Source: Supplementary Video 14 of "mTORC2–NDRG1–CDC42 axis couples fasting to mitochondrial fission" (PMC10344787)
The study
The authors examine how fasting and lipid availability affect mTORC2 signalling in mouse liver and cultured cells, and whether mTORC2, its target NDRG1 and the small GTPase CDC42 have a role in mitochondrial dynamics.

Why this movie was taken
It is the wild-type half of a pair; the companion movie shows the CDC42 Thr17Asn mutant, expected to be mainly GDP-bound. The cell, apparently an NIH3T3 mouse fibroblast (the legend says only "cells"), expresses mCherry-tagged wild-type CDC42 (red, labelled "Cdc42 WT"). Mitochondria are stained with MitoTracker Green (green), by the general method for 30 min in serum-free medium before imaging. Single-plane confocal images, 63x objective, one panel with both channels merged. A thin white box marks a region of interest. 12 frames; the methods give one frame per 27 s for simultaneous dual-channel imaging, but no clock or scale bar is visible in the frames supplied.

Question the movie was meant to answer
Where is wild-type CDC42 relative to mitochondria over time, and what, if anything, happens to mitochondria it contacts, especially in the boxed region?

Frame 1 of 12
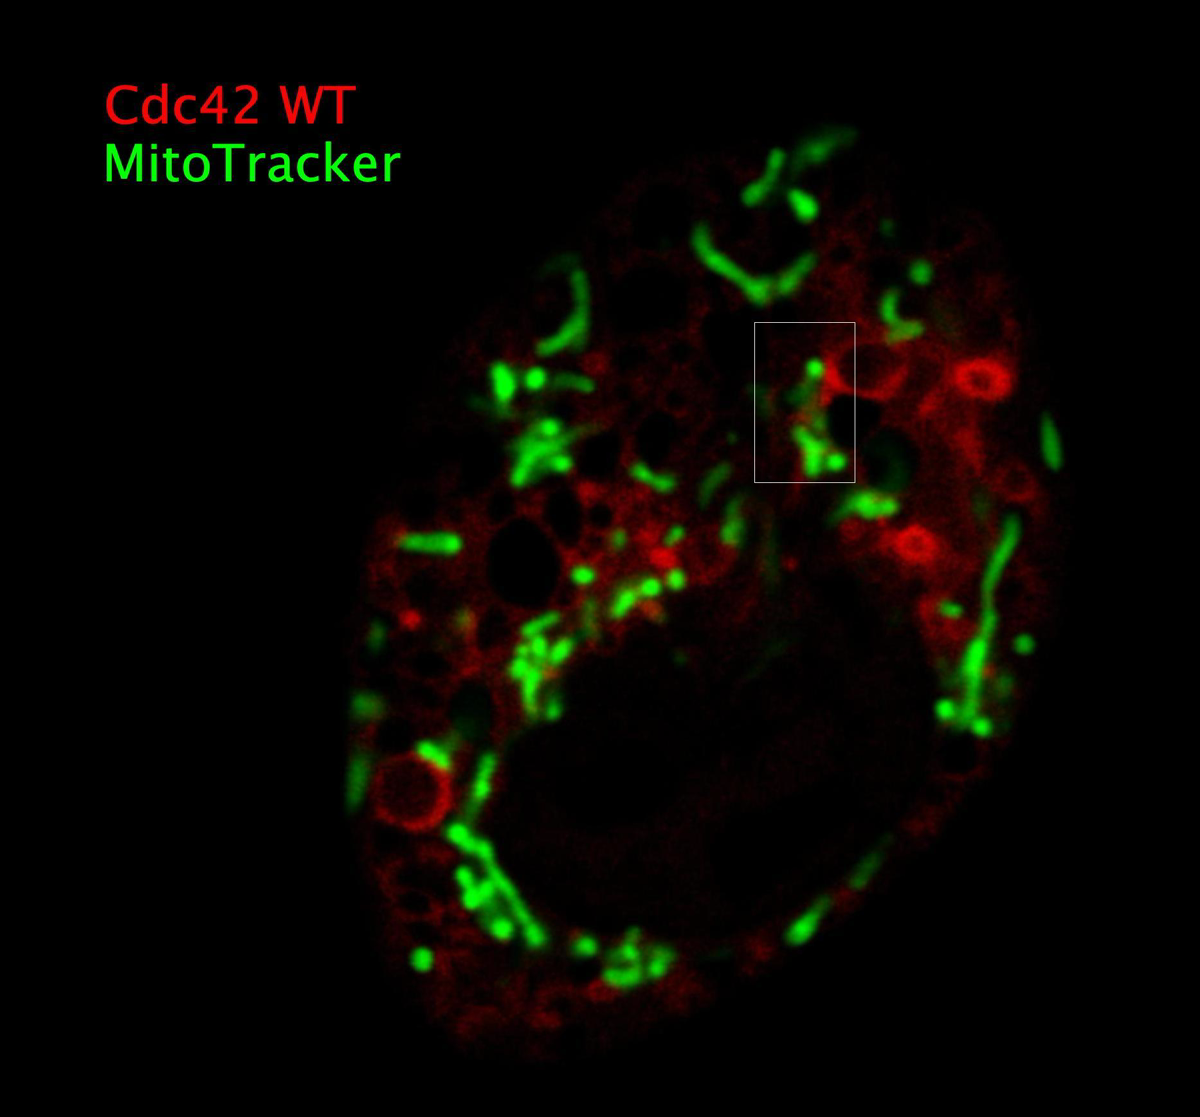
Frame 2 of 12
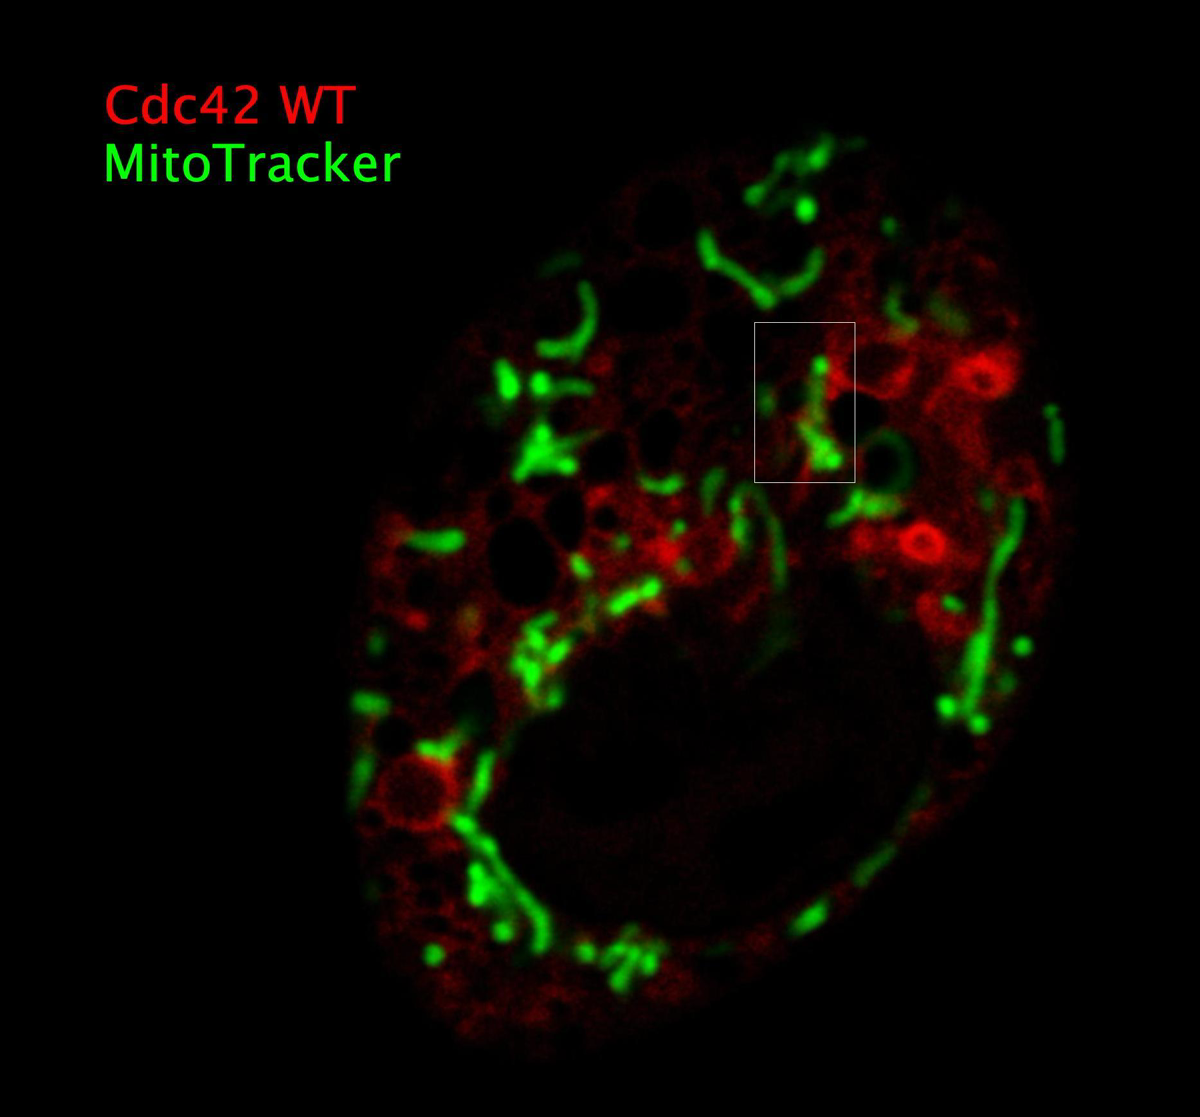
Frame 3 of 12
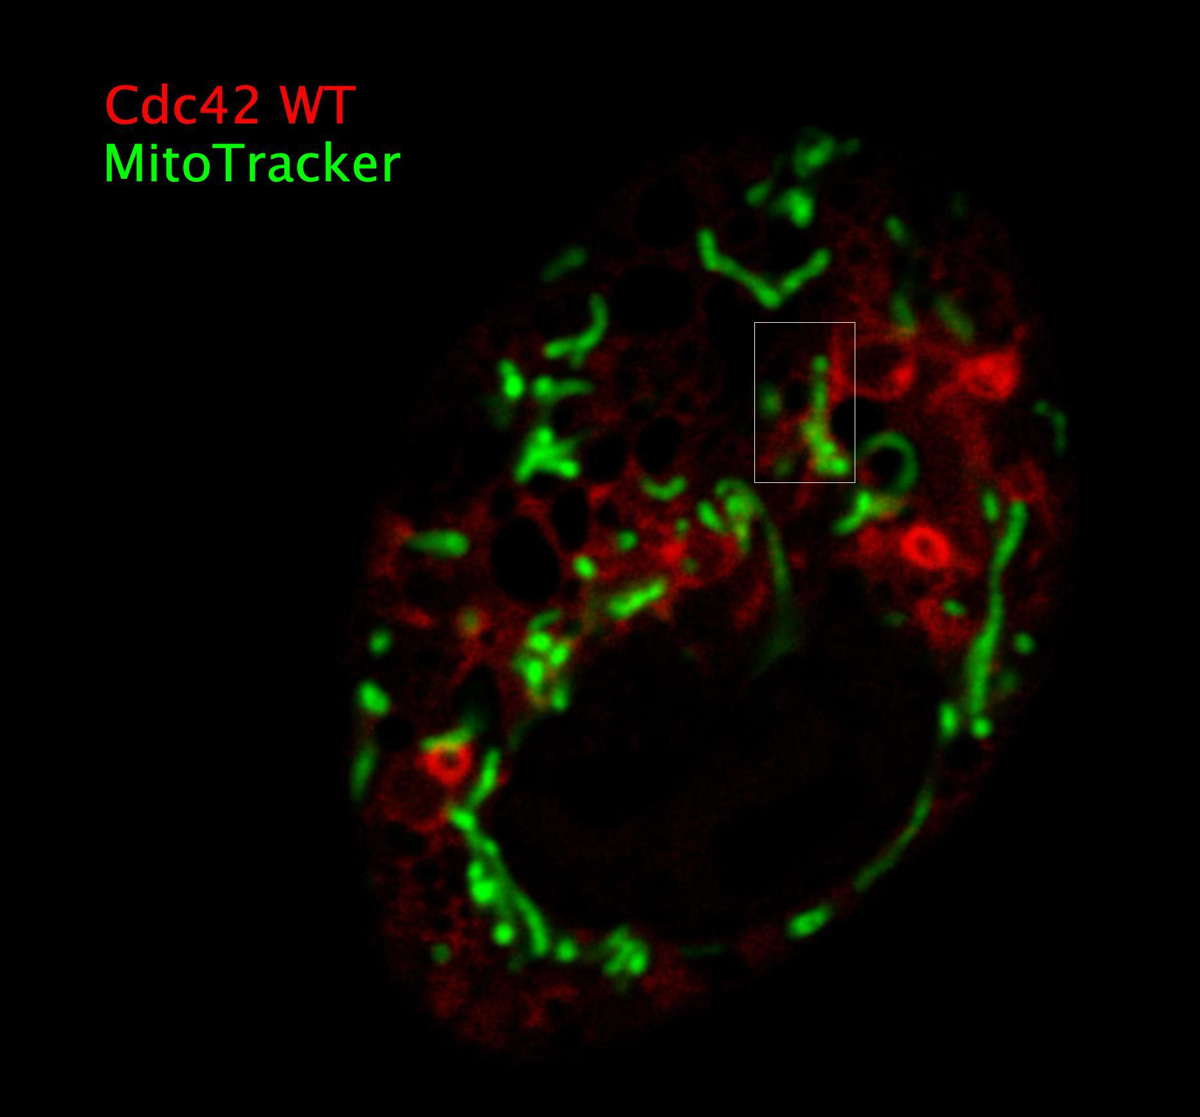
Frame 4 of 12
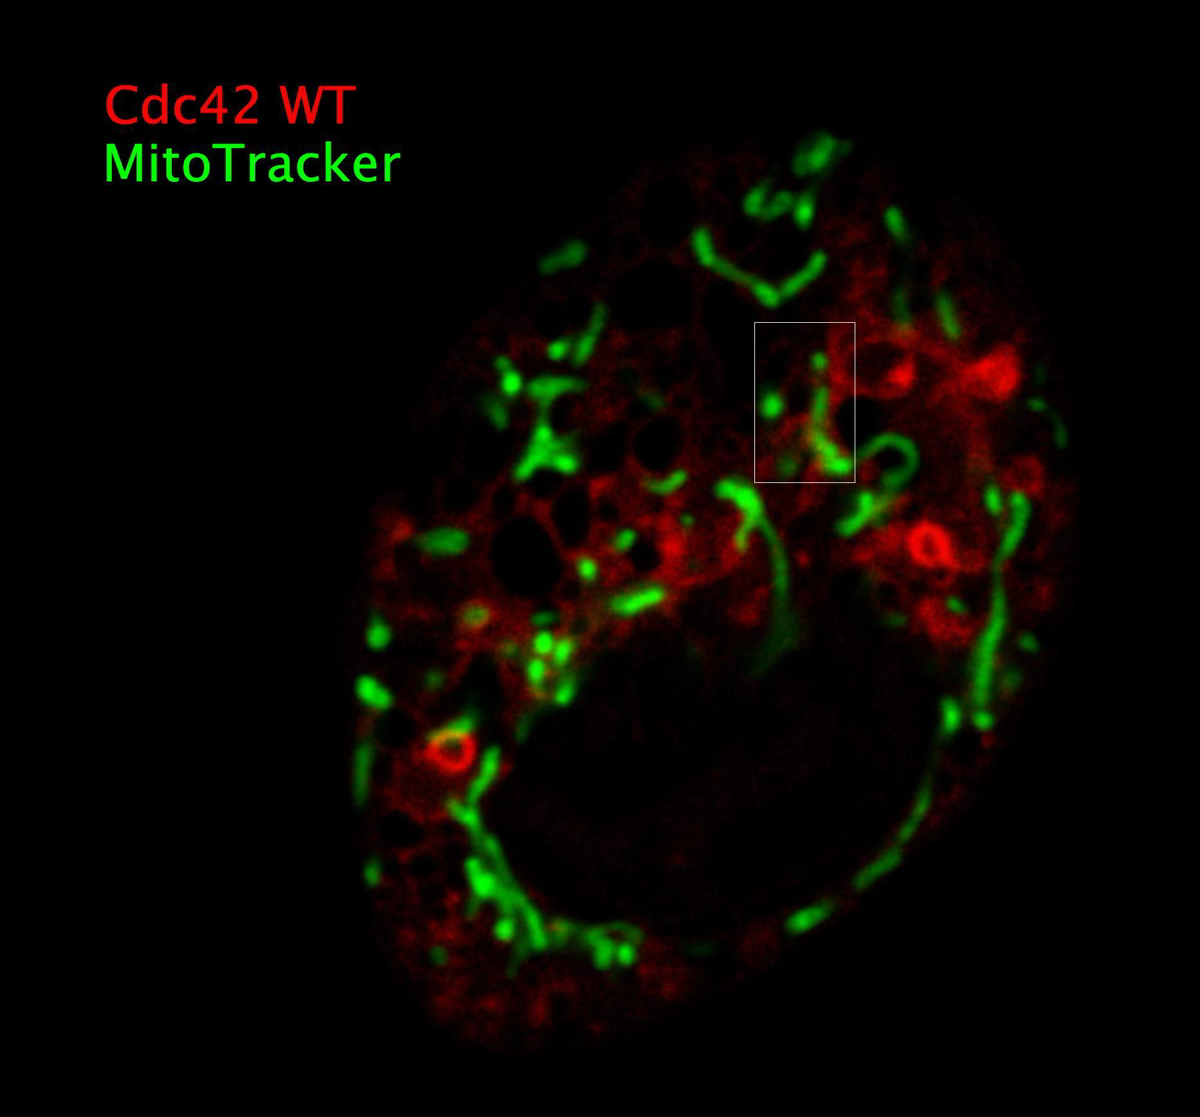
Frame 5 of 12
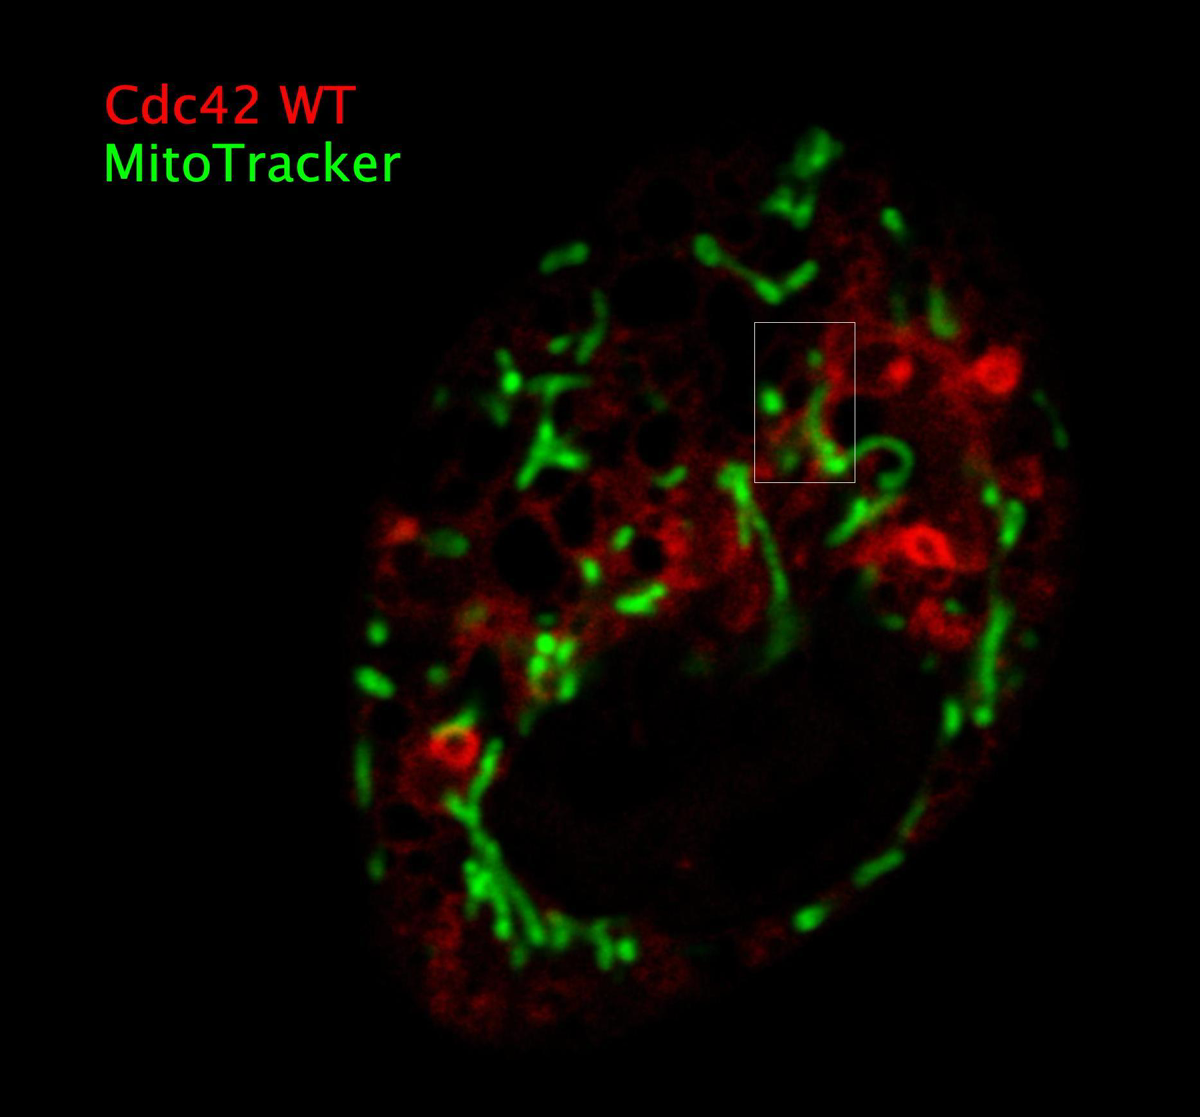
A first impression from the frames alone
A MitoTracker-positive body gradually becomes enclosed by a CDC42 rim. Frames show a dim MitoTracker body at this site from early on with only weak CDC42 around it (frames 1-4). The CDC42 signal thickens around it (5-6), and it then sits inside a clear ring (7-12). The body stays dimmer than neighbouring mitochondria and does not leave. Inference: CDC42 membrane may be building around a mitochondrion or mitochondrial fragment, for example an engulfed organelle, a mitochondrion-derived vesicle inside an endosome, or a mitochondrion pressed into a vesicle. Other readings are a ring rising into the plane over an unrelated mitochondrion, or dye accumulating in an endosome or lysosome. If real, this is a CDC42-mitochondrion relation other than division, and the background does not predict it.

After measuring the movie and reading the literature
CDC42 ring around a mitochondrion: mostly focus
In one cell, one small MitoTracker-stained body ends the movie inside a closed ring of CDC42, but the ring clears in step with the body's brightness, much as it does for ordinary mitochondria in CDC42-rich areas, so movement into focus explains the "gradual enclosure" better than a wrapping event.

The decisive test, a z-stack with markers for mitochondrial and endosomal membranes, does not exist for this movie, so true enclosure is untested.

What is seen is real but single: 1 body in 1 cell. To the left of the nucleus, just outside the perinuclear mitochondria, a MitoTracker-positive body about half a micrometre wide ends the movie inside a closed CDC42 ring. Closure rises from a minority of angles in frames 1-2 to all angles in frames 7-12. The late rim is about three times its surroundings and on its outer side stands against almost empty cytoplasm. Green does not leak into red, and other CDC42 rings hold almost no green.

The gradual part is best explained by focus. The body's bleach-corrected brightness roughly doubles, and hole depth follows it, including the dip in frame 5. Once brightness is included, time has no detectable effect. The comparison with other mitochondria is the strongest evidence: in 185 detections with similar red around them, dim ones show no hole, intermediate ones a moderate hole and bright ones a deep hole, on nearly the same curve as this body. Becoming "enclosed" is therefore what an ordinary mitochondrion in CDC42-rich material would show as it comes into focus.

Several measurements go the other way. Between frames 6 and 7 the hole deepens at equal brightness, and total CDC42 around the body rises. The final rim is stronger than the comparators'. So slow accumulation is not excluded. A measurement also went against my first reading: I had taken the early red as the pole of a coated sphere, but it is off centre by 9-16 px at its peak, and I have dropped that argument.

What the ring is remains open. It may be a CDC42-coated compartment fitting tightly round the body, or a mitochondrion embedded against CDC42-rich membrane; I rate these about equal. Of 1277 green-spot detections only this body gave the strong closed ring, in 5 frames, and 16 others gave weak rims; the Thr17Asn movie gave none convincing. With one cell each, nothing follows about genotype.

The paper reports contacts that end in division, and its figure of this cell shows another region; Fig. 6 does not show this either. Whole mitochondria in Rab5 endosomes, CDC42 on endosome-like vesicles and CDC42-dependent actin cages are known. What is left as new is one CDC42 ring in a cell given no deliberate mitochondrial damage, with cause, membrane identity and function untested.

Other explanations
1. CDC42 membrane is actively built round the mitochondrion in the movie: about 12%. For: net red gain, closing ring, frame 6-7 deepening at equal brightness. Against: time has no detectable effect once brightness is included; outward rim nearly flat from frame 3 to 12 (106/78/73/57/69 to 117/88/73/69/73), most gain being beside the bright CDC42 mass.
2. Ordinary exclusion of red by a mitochondrion lying in CDC42-rich material: about 40-45% for the static ring. For: hole depth matches 185 comparator detections. Against: this rim is stronger (91-111 in frames 8-12; comparator median about 74) and faces nearly empty cytoplasm.
3. Unrelated ring rising over a body at another height: about 4%. Against: hole and body co-register and clear together.
4. Dye trapped in an endosome or lysosome: about 4%. Against: other rings hold almost no green; brightness reaches the mitochondrial median. Not excluded without a second marker.
Bleed-through, saturation and lateral drift do not explain it.

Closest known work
Nearest opened: PMC5290275 (passages): whole mitochondria inside large (about 500 nm) Rab5 endosomes, by EM tomography after FCCP with Parkin. Same: size and geometry. Differs: Rab5, damaged mitochondria, enclosure proven.
PMC5932465 (passages): cdc42 activity needed for F-actin cages round Parkin-positive mitochondria after 2 h CCCP. Same: CDC42 linked to encapsulation. Differs: inhibitor evidence, actin/MYO6 cages; no CDC42 ring in the passages read.
PMC6646525 (review passages): CDC42 on Rab5-dependent endosome-like vesicles, making a CDC42 rim on an endosome expected.
PMC12550048 (opened, no match for Cdc42): peri-mitochondrial actin within 2 min of damage.
PMC5780041 (abstract only): endosomal Rab cycle in Parkin mitophagy.
Left as new: only a CDC42-labelled ring round one mitochondrion-like body without added damage, if it is a true compartment.

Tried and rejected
Polar-cap reading of frames 1-2: rejected, early red is off centre. Looser coverage score flagged label text and weak exclusion rims, so it was used only for ranking. Hole-centroid tracking failed in frames 6 and 10-12 (window caught dark cytoplasm); the separate ring finder was used instead, offset about 5 px in frame 10. Checks gave no output and are not used. Later searches gave no closer match.

